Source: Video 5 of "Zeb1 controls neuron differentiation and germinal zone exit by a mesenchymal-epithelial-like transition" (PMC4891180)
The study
The authors raise or lower Zeb1 in mouse cerebellar granule neuron progenitors and granule neurons, in dissociated culture and in cerebellar slices, and examine differentiation, cell shape and migration. They also express selected other genes together with Zeb1.

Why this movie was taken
It belongs to a set comparing control cells, cells over-expressing Zeb1, and cells over-expressing Zeb1 plus one further gene. Here the further gene is Pard6a, a cell polarity protein. Cells were purified from postnatal day 7 mouse cerebellum, nucleofected with expression vectors and plated in dissociated culture. Green is Centrin2-Venus, which marks the centrosome as a small bright spot and also labels the cytoplasm; red is H2B-mCherry, which marks nuclei. Single panel, spinning disk confocal. The printed clock (hours:minutes:seconds) runs from 00:17:42 to 01:47:26 over 46 frames, about 2 min apart. Scale bar 10 µm.

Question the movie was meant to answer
In cells expressing both Zeb1 and Pard6a, what shape do the cells have, do they move and how, and where is the centrosome relative to the nucleus over time?

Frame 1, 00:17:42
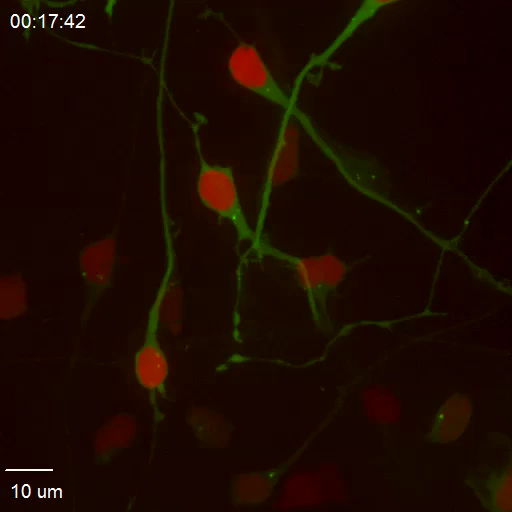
Cerebellar granule neurons normally mature by growing processes and then migrating along them. In other work on these cells, the centrosome often advances into the leading process before the nucleus follows, as microtubules and actomyosin pull the soma forward in steps. Par6, encoded by Pard6a, helps organise this centrosome and cytoskeletal machinery. Zeb1 is best known in epithelia for repressing polarity genes and favouring a mesenchymal state, so adding Pard6a back alongside it tests whether lost polarity function explains Zeb1's effects on shape and movement.

At this first time point, the brightest cells are already polarised neurons. The upper cell extends a thick, tapering process tens of micrometres long from one pole and a much thinner one from the other, and the lower-left cell is similarly bipolar. Centrin2-Venus places the centrosome at the base of the thick process in the upper cell and in the neck just ahead of the H2B-mCherry nucleus in the central cell, an arrangement suited to nuclear movement toward that side. In the lower-left cell, the spots overlie the nucleus, so its centrosome is not clearly ahead. Dimmer cells probably express less or lie out of focus. One frame cannot show whether any cell is migrating.

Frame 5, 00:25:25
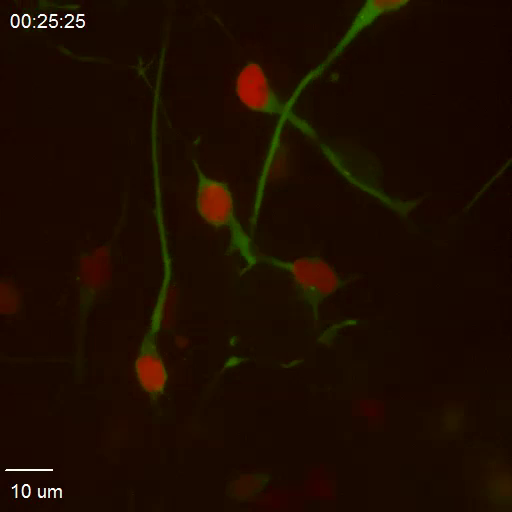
The upper and central neurons are migrating, each carrying its nucleus toward its thick process. The upper nucleus gains about 3 µm in under eight minutes relative to neighbours that share a slight field drift. The central nucleus gains only about 1.5 µm, and the lower-left cell essentially stays put. Cells expressing Zeb1 and Pard6a can therefore move, though not all do so at once.

Centrin2-Venus keeps the centrosome on the leading side in both moving cells while it is visible. The upper nucleus appears to close slightly on its centrosome, whereas the central cell holds its centrosome in the neck ahead of the nucleus. This fits a linked advance in which actomyosin and microtubule motors probably draw the nucleus toward the centrosome, although forces are not imaged.

By 00:25:25 the centrosomes of both cells, fine neurites and many dim cells fade together, which indicates a focus shift rather than neurite retraction or centrosome loss.

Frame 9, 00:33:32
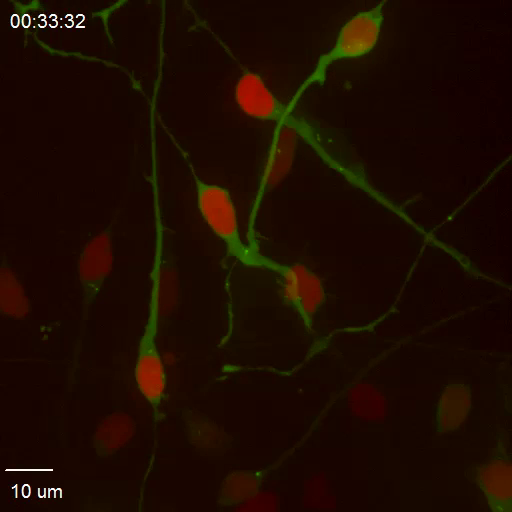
The central neuron now shows a two-step advance. Its nucleus elongates and moves up until it almost touches the centrosome (00:29:30). Centrin2-Venus then shows the centrosome jumping about 4 µm deeper into the process by 00:33:32, while the H2B-mCherry nucleus barely advances, reopening the gap. This fits the alternating cycle known from other granule neuron work, in which the centrosome leads and the nucleus is probably drawn after it by motors and actomyosin.

A third bipolar neuron slides into view soma-first along its thick process, covering roughly 8 µm by 00:29:30 and then slowing sharply. As it slows, a narrow neck and a swelling form ahead of its soma, perhaps preparing the next step; its centrosome is not clearly resolved. The upper neuron creeps forward with its centrosome still in front, and the lower-left one stays put. So Zeb1 plus Pard6a cells move in unsynchronised bursts.

The fine neurites have returned intact, supporting the focus-shift reading.

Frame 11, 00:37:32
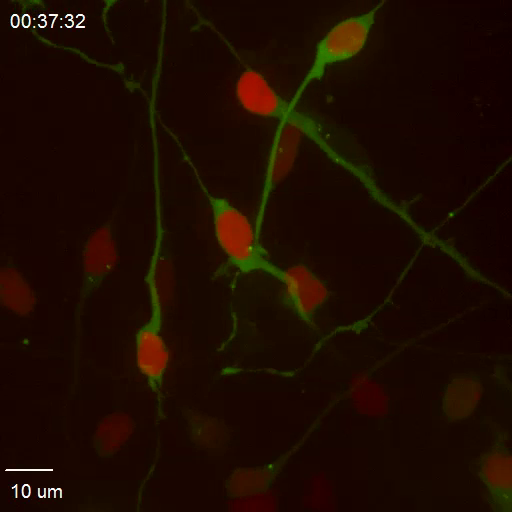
The nuclei are now catching up with their centrosomes, completing the second half of the step. In the central neuron, Centrin2-Venus shows the centrosome nearly stationary in the process while the H2B-mCherry nucleus advances about 5–6 µm and reaches it. The gap opened earlier therefore closes by nuclear movement, strengthening the two-step reading.

The lower-left neuron leaves its pause. Its nucleus moves roughly 4–5 µm into the thick process, most of it by 00:35:33. The centrosome also moves forward, but less, so the nucleus overtakes part of the gap and overlaps it. The centrosome leads at the start, but need not stay clear of the nucleus throughout. A ragged tail remains behind the soma, where actomyosin contraction may be helping.

In the upper-right neuron, the soma advances about 3 µm and absorbs the swelling ahead, erasing the neck, which supports the swelling as preparation for the next step. The upper neuron, which had been creeping forward, now pauses, so bursts remain unsynchronised.

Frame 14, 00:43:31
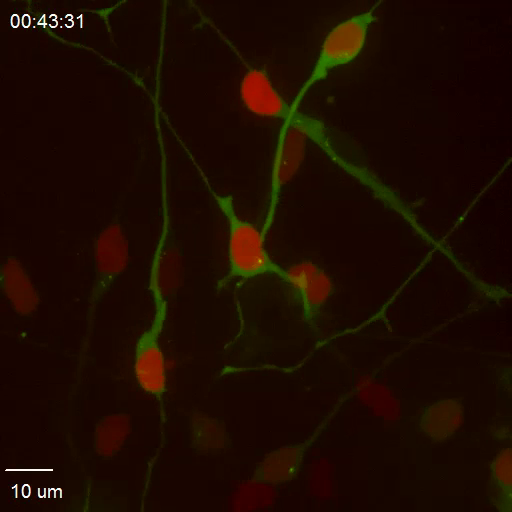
The central neuron makes another step by the same mechanism. Centrin2-Venus shows its centrosome moving further into the leading process by 00:41:29, then the H2B-mCherry nucleus, advancing about 3–4 µm overall, closes the gap so the two overlap at 00:43:31. The soma also pulls away from its trailing swelling, stretching a neck behind it.

A dim neuron at the lower edge moves most: its nucleus speeds up, travelling roughly 7 µm toward a centrosome at the base of its process and largely closing their gap. Strong reporter expression is thus not required for movement.

The lower-left neuron reverses. Its nucleus slips back about 3 µm, fastest at first, undoing much of its earlier advance and leaving a cytoplasm-filled space ahead. Probably forward pull eased or process tension relaxed; its centrosome is too faint to decide. Steps in these cells are therefore reversible.

The upper and upper-right neurons largely pause.

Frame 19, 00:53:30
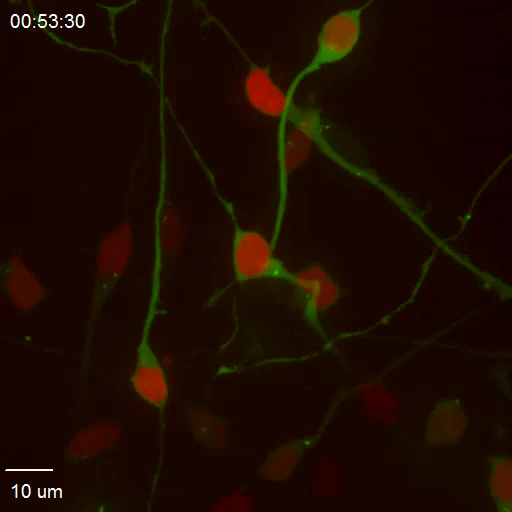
A dim neuron lying beside the lower-left cell's thick process makes the largest move, carrying its nucleus about 8 µm along it, some 6 µm of that between 00:51:30 and 00:53:30. Faint Centrin2-Venus spots overlie the nuclear front at 00:49:29, sit in the cone just ahead of it at 00:51:30 and overlie it again after the jump, which fits a short centrosome lead followed by a fast nuclear step.

Two other neurons send their centrosomes ahead. In the dim lower-edge cell, the centrosome leaves the nuclear border for the neck of the process, advancing about 6–7 µm, mostly by 00:49:29, then holds there, while the H2B-mCherry nucleus gains only about 1 µm. In the central cell it advances about 3 µm into a new swelling while the nucleus stays put and rounds up. Both are probably primed for a nuclear step.

The lower-left neuron slips back roughly another 3 µm as its wavy process straightens, which favours backward pull on the soma over slackened process tension. A dim neighbour below it shifts about 4 µm sideways.

In a weakly labelled neuron near the lower right, the centrosome, seen earlier on one flank of the nucleus, reappears at the upper pole by 00:47:29, so it does not hold one position.

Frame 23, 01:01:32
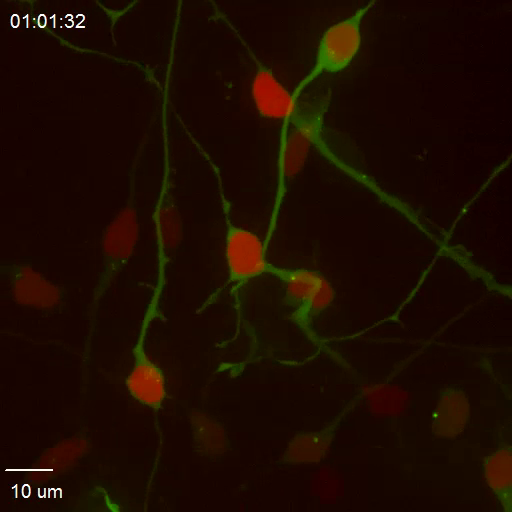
The dim lower-edge neuron takes the nuclear step its centrosome had prepared. Its H2B-mCherry nucleus advances about 5–6 µm, mostly between 00:55:31 and 00:59:29, while the centrosome shifts little and ends up overlying it. This again fits a nucleus drawn toward a nearly stationary centrosome.

The expected central step does not follow. The bright Centrin2-Venus spot moves about 4 µm further along the neck, whose swelling flattens, while the nucleus drifts 1–2 µm the other way, so the gap from nuclear centre to spot widens from about 6 to 11 µm. The spot now abuts a neighbouring dim nucleus, but it can be followed step by step from the central neuron's own process, so it is most likely that cell's centrosome, advancing without its nucleus.

Centrosome-first order is not universal: a dim neuron to the left of the lower-left cell's thick process jumps about 3 µm after 00:57:33 with its spots behind the nucleus.

The lower-left nucleus stops slipping as its process bends again, suggesting that backward tension has eased. The dim neighbour below it glides about 7 µm. In the weakly labelled lower-right neuron, the centrosome swings from the upper pole back to the flank by 01:01:32, with little nuclear movement.

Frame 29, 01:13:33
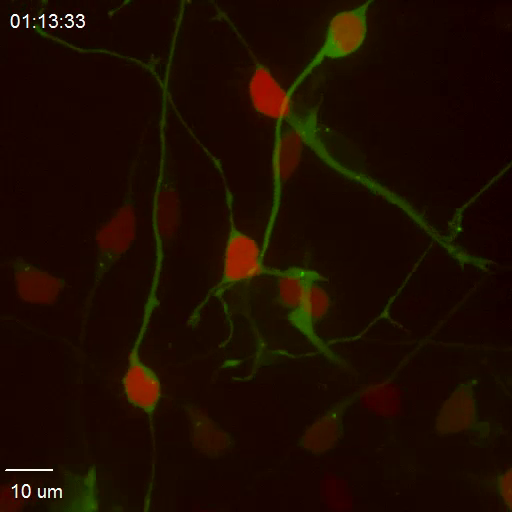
The weakly labelled neuron near the lower right edge swings its centrosome around the nucleus again. Centrin2-Venus leaves the flank, overlies the nucleus by 01:07:31, then settles beyond the far upper pole, about 11 µm from its start. The H2B-mCherry nucleus tapers toward that pole but shifts only about 2 µm. Having already visited the upper pole and returned, this centrosome is roving rather than clearly repolarising the cell. Microtubule forces probably reposition it; rotation of the whole cell is an alternative.

The dim lower-edge neuron starts another advance: its nucleus gains about 4–5 µm and its centrosome about 7 µm, re-emerging at the process base. Here the two move together, so the steps need not strictly alternate.

The central nucleus still does not follow. Its centrosome moves about 3 µm further by 01:05:29 into a swelling of the process, then slips slightly back within it while the neck thins, leaving it about 13 µm from the nuclear centre. The dim nuclear pair beneath shows weaker spots of its own, which supports this assignment.

The dim neuron beside the lower-left process advances another 3 µm. The upper-right soma slips back 2–3 µm. The upper neuron's nucleus stays paused.

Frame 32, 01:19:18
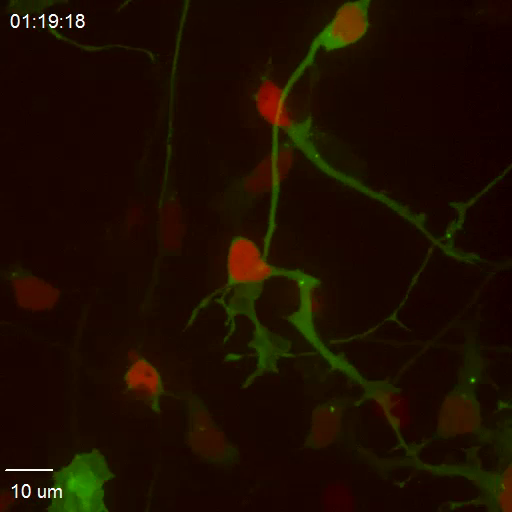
The central neuron appears to answer its forward centrosome. Its H2B-mCherry nucleus pushes a pointed beak into the neck, clearest at 01:17:31, although the nuclear body shifts only about 1 µm. The centrosome stays within about 2 µm of its position in the process, some 13 µm from the nuclear centre. Microtubule pull or actomyosin squeezing could deform the nucleus this way.

A large growth cone has come into the field below the lower-left neuron. Its Venus-filled sheet is sharpest when focus drops to the substrate, but its edge moves about 3 µm further in between 01:15:17 and 01:19:18, so it is probably advancing as well as coming into focus.

The upper neuron ends its pause, its nucleus advancing about 2 µm toward the thick process. A dim neuron beneath the upper-right cell's process elongates and glides about 5 µm toward its own cytoplasmic cone, with faint spots near its trailing end, another possible exception to centrosome-first order. The lower-right neuron keeps its centrosome at the upper pole, now in a cytoplasmic extension beyond the nucleus.

Thin neurites and the sheets beneath the central neuron alternately vanish and return with focus, so they need not be retracting or growing.

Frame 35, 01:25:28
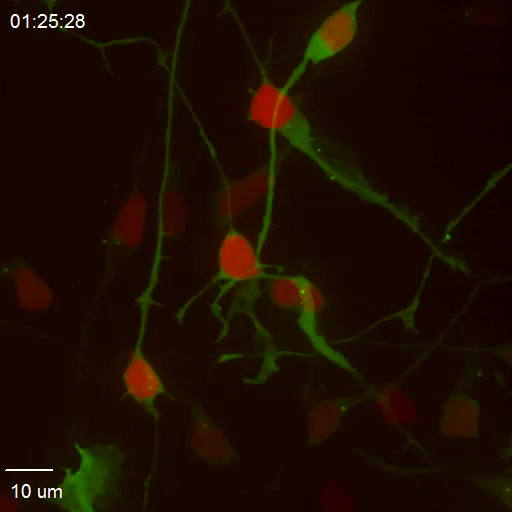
The expected central step fails. Instead of following its beak, the H2B-mCherry nucleus rounds up and slips back about 1.5–2 µm, leaving a thinner neck, while its Centrin2-Venus centrosome moves about 2 µm deeper into the process, between two dim nuclei. The gap from nuclear centre to centrosome widens to about 15 µm, so a forward centrosome is not enough to bring the nucleus along; the narrow neck may be an obstacle.

Along the upper neuron's thick process, a bright spot moves about 5 µm away from the soma, mostly after 01:23:23, while the nucleus stays put. This need not be a centrosome advance: a fainter spot remains at the process base beside the nucleus, and a flat, dim Venus-labelled cell with no visible H2B-mCherry lies against this stretch, so the bright spot may be that cell's centrosome or a moving granule. The lower-edge cell advances its own centrosome about 2 µm toward the process.

The dim neuron beneath the upper-right cell's process glides another 6 µm, and faint spots near its rear still suggest an exception to centrosome-first movement. The upper-right soma regains the 2–3 µm it had lost. The lower-left nucleus stays paused beneath its spots.

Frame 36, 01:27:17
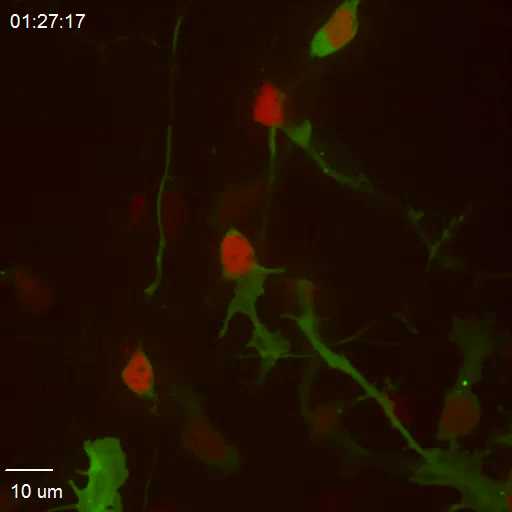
No further nuclear step is visible in this interval of under two minutes. The focal plane has moved, probably toward the substrate, so H2B-mCherry nuclei show smaller cross-sections, and flat lamellae sharpen beneath the central neuron and at the far end of the thick process below it. These sheets probably provide adhesion for traction. Their sudden appearance, and the apparent break in the lower-left neuron's process, reflect this focus change rather than growth or severing.

The bright Centrin2-Venus spot in the upper neuron's thick process lies about 2 µm nearer the soma, while another beside it barely moves. Such back-and-forth shifts without nuclear movement, next to a second dim Venus-labelled cell, leave it open whether either spot is the upper neuron's centrosome.

The weakly labelled lower-right neuron shows two spots at its upper pole, a bright one and a fainter one closer to the nucleus, possibly a separated centriole pair. The bright one lies about 3–4 µm from its last position and nearer the nucleus, with a broad cytoplasmic extension beyond it, although this shift may partly come from focus.

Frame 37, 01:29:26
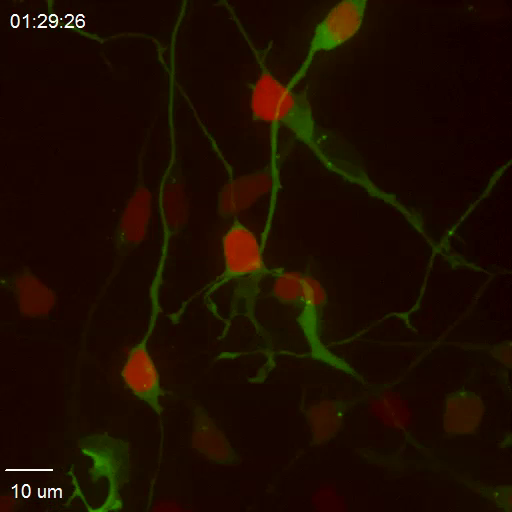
The cells show no convincing nuclear step over these two minutes, but the returning focus clarifies how they are connected. The lower-left neuron's process is again unbroken, confirming that it was not severed. The sheets beneath the central neuron fade as raised branches appear, which fits lamellae spread on the substrate below a higher soma.

A thin Venus-labelled neck now runs from the central soma across two dim nuclei into the thick process holding the bright centrosome. This strengthens the view that the centrosome belongs to the central neuron, although overlap with those cells cannot be fully excluded. It now sits about 18 µm from the centre of a nucleus that has not followed, and the thin neck may hinder nuclear passage.

In the lower-right neuron, only a weak spot close to the upper nuclear pole is sharp; it may be the fainter of the two seen at substrate focus, so it does not show the centrosome moving back. The bright spots along the upper neuron's process shift by a few micrometres without any nuclear advance. Upper nuclei shift together by about 1.5 µm, so I would not call that migration.

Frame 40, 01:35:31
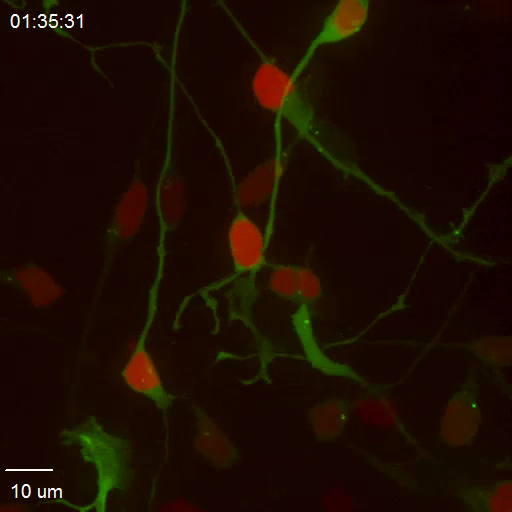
The central neuron's centrosome and nucleus are separating further. Centrin2-Venus shows the centrosome about 4 µm deeper in the thick process, about 21 µm from the nuclear centre, while the H2B-mCherry nucleus elongates the other way, gaining little beyond the roughly 1–1.5 µm upward shift of its neighbours. The neck between them fades, leaving the thick process with a blunt end, as though most of its cytoplasm had moved on with the centrosome. The neck may have thinned, broken or left focus. The dim nuclear pair keeps a weaker spot of its own, so the bright one is unlikely to be theirs.

The upper neuron's nucleus retreats about 1.5 µm more than its neighbours, while a bright spot in its process also lies nearer the soma.

The dim neuron above the central cell advances its nucleus about 4 µm toward faint spots. If these are the ones I placed at its rear, it has reversed, weakening the exception to centrosome-first movement.

In the lower-right neuron, the centrosome slips to the shoulder of the nucleus, so its position is not fixed. At the right edge, a dim nucleus glides in by about 4 µm. The growth cone below the lower-left neuron extends about 4 µm further.

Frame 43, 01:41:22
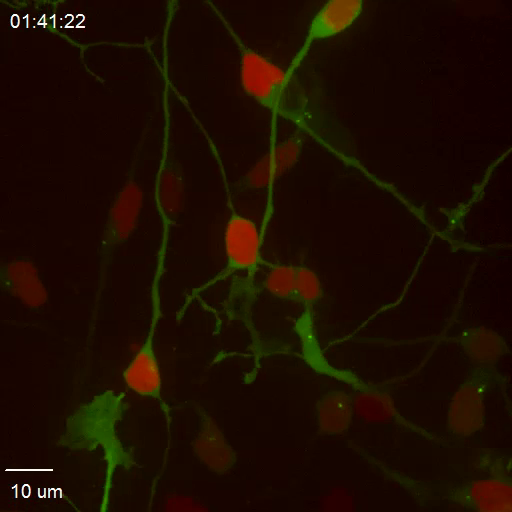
Two dim neurons now move with the centrosome in front. In the neuron entering at the right edge, Centrin2-Venus passes over the H2B-mCherry nucleus to its leading side, covering about 8 µm from 01:37:30 while the nucleus gains only about 2 µm. Microtubule pull probably drives this. In the dim neuron above the central cell, the nucleus narrows and advances 4–5 µm behind a spot at its leading tip, supporting the reversal.

The upper neuron retreats: its nucleus turns angular and slips back about 3 µm beyond the shift of its neighbours. By 01:39:27 two bright spots on its process have jumped together toward the soma, but the flat dim cell lying there leaves their ownership open. Forward pull on this nucleus may have failed.

The central neuron's centrosome moves another 3 µm away, to about 25 µm from its nuclear centre. A thin neck reappears between its process and the dim nuclear pair, so thinning or focus is likelier than breakage. The lower-right cell's centrosome returns to the upper pole, and its nucleus shifts about 3 µm the same way.

Below the lower-left neuron, the growth cone unfolds and advances about 6 µm, with a narrow shaft now visible behind it.

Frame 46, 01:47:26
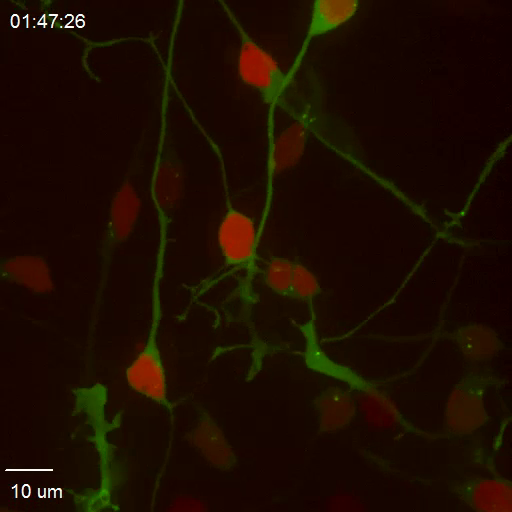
The central neuron's centrosome moves another 4 µm down the thick process and ends about 30 µm from the nuclear centre, joined to the soma region only by a thin strand across the dim nuclear pair. Its nucleus does not follow, so the two are uncoupled at this distance.

The lower-left neuron changes little. One faint Centrin2-Venus spot stays at the nuclear edge facing the thick process, and another shows over the side facing the thin neurite from 01:45:30, where one was also seen earlier, so this looks like two spots rather than one travelling. The nucleus tapers toward the thin neurite while its centre barely moves.

The dim neuron above the central cell advances about 4 µm beyond the field drift, mostly by 01:43:31, and its long nucleus shortens as the rear catches up. The right-edge nucleus largely closes on its leading centrosome. The upper nucleus shifts back about 2 µm, roughly half of it shared with the central nucleus.

The growth cone advances another 2 µm by 01:45:30, then its sheet narrows abruptly, leaving spikes while the tip largely holds, probably as side adhesions release.

By the end, these mostly bipolar cells remain motile, with centrosome-first steps common but reversible.

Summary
Migrating granule neurons couple a centrosome in the leading process to a nucleus that follows, with actomyosin and microtubule motors implicated in other work (PMC4289176). Here, most clearly visible Zeb1 + Pard6a cells were already bipolar at 00:17:42. The central neuron showed the two-step cycle best: its centrosome advanced by 00:33:32, its nucleus followed by 00:37:32, and a second step ended at 00:43:31, after about 13 µm. Its nucleus then stalled while its centrosome went on alone, from about 6 µm to about 30 µm ahead of the nuclear centre. The dim lower-edge neuron repeated steps (00:53:30–01:01:32) and later moved nucleus and centrosome together, covering roughly 24 µm. A dim neuron beside the lower-left process covered about 26 µm, including a jump of about 6 µm in two minutes (00:53:30).

The lower-left neuron advanced, slipped back, and finished near its start. The upper neuron moved forward early and retreated late, leaving little net displacement. One lower-right neuron moved its centrosome repeatedly around its nucleus (00:47:29, 01:01:32, 01:13:33). A growth cone advanced into the field from about 01:15. Movement was intermittent, unsynchronised and reversible. Because lamellae and fine neurites came and went with focus, their growth and retraction are less certain.

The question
This movie answers it partly. Shape is clear: most bright cells are bipolar, with a tapering thick process and a thinner opposite one (00:17:42, 00:43:31). They move in bursts along processes, with pauses and reversals. The centrosome often leads the nucleus (central cell, 00:33:32–00:37:32; lower-edge cell, 00:53:30–01:01:32), but can overlie it, trail it, circle it, or advance without it (central cell, 01:01:32–01:47:26).

Bright spots along the upper neuron's process may belong to a dim, flat cell lying there, so its centrosome cannot be followed reliably late on. Neither Zeb1 nor Pard6a is imaged directly, so expression per cell is unknown. In the companion control movie, cells also carry long neurites; in the companion Zeb1-only movie, bright cells are compact with short, ruffled protrusions and several spots over or beside nuclei. The long bipolar cells here resemble the control more, but one field per condition cannot establish a rescue.

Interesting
1. A dim neuron beside the lower-left cell's thick process moves about 26 µm along it (compare 00:17:42, 00:43:31, 01:13:33 and 01:47:26). The neighbour's process may guide it. I am fairly sure of the movement, but not of contact. Z-stacks, adhesion blockade or laser cutting of the process would test this.

2. The dim neuron to its left moves about 12 µm while its spots stay mostly at the rear of the nucleus. Some cells may migrate without a leading centrosome, perhaps because they express less Pard6a. I am moderately confident, if the spots are its centrosome. Per-cell Pard6a tagging, pericentrin staining and centrosome ablation would test this.

3. The central neuron's centrosome can be followed from the front of its nucleus, through a thinning neck, into a thick process about 30 µm from the nuclear centre. The neck may block the nucleus, or the link between nucleus and microtubules may have failed; loss of the linker Nesprin-2 weakens nucleus–centrosome coupling in granule cells (PMC11310688). I am fairly confident of ownership, since the dim nuclei it passes show weaker spots of their own, but not of the cause. A membrane label with volumetric imaging would settle ownership, photobleaching across the neck would test continuity, and perturbing nucleus–microtubule linkers would test coupling.

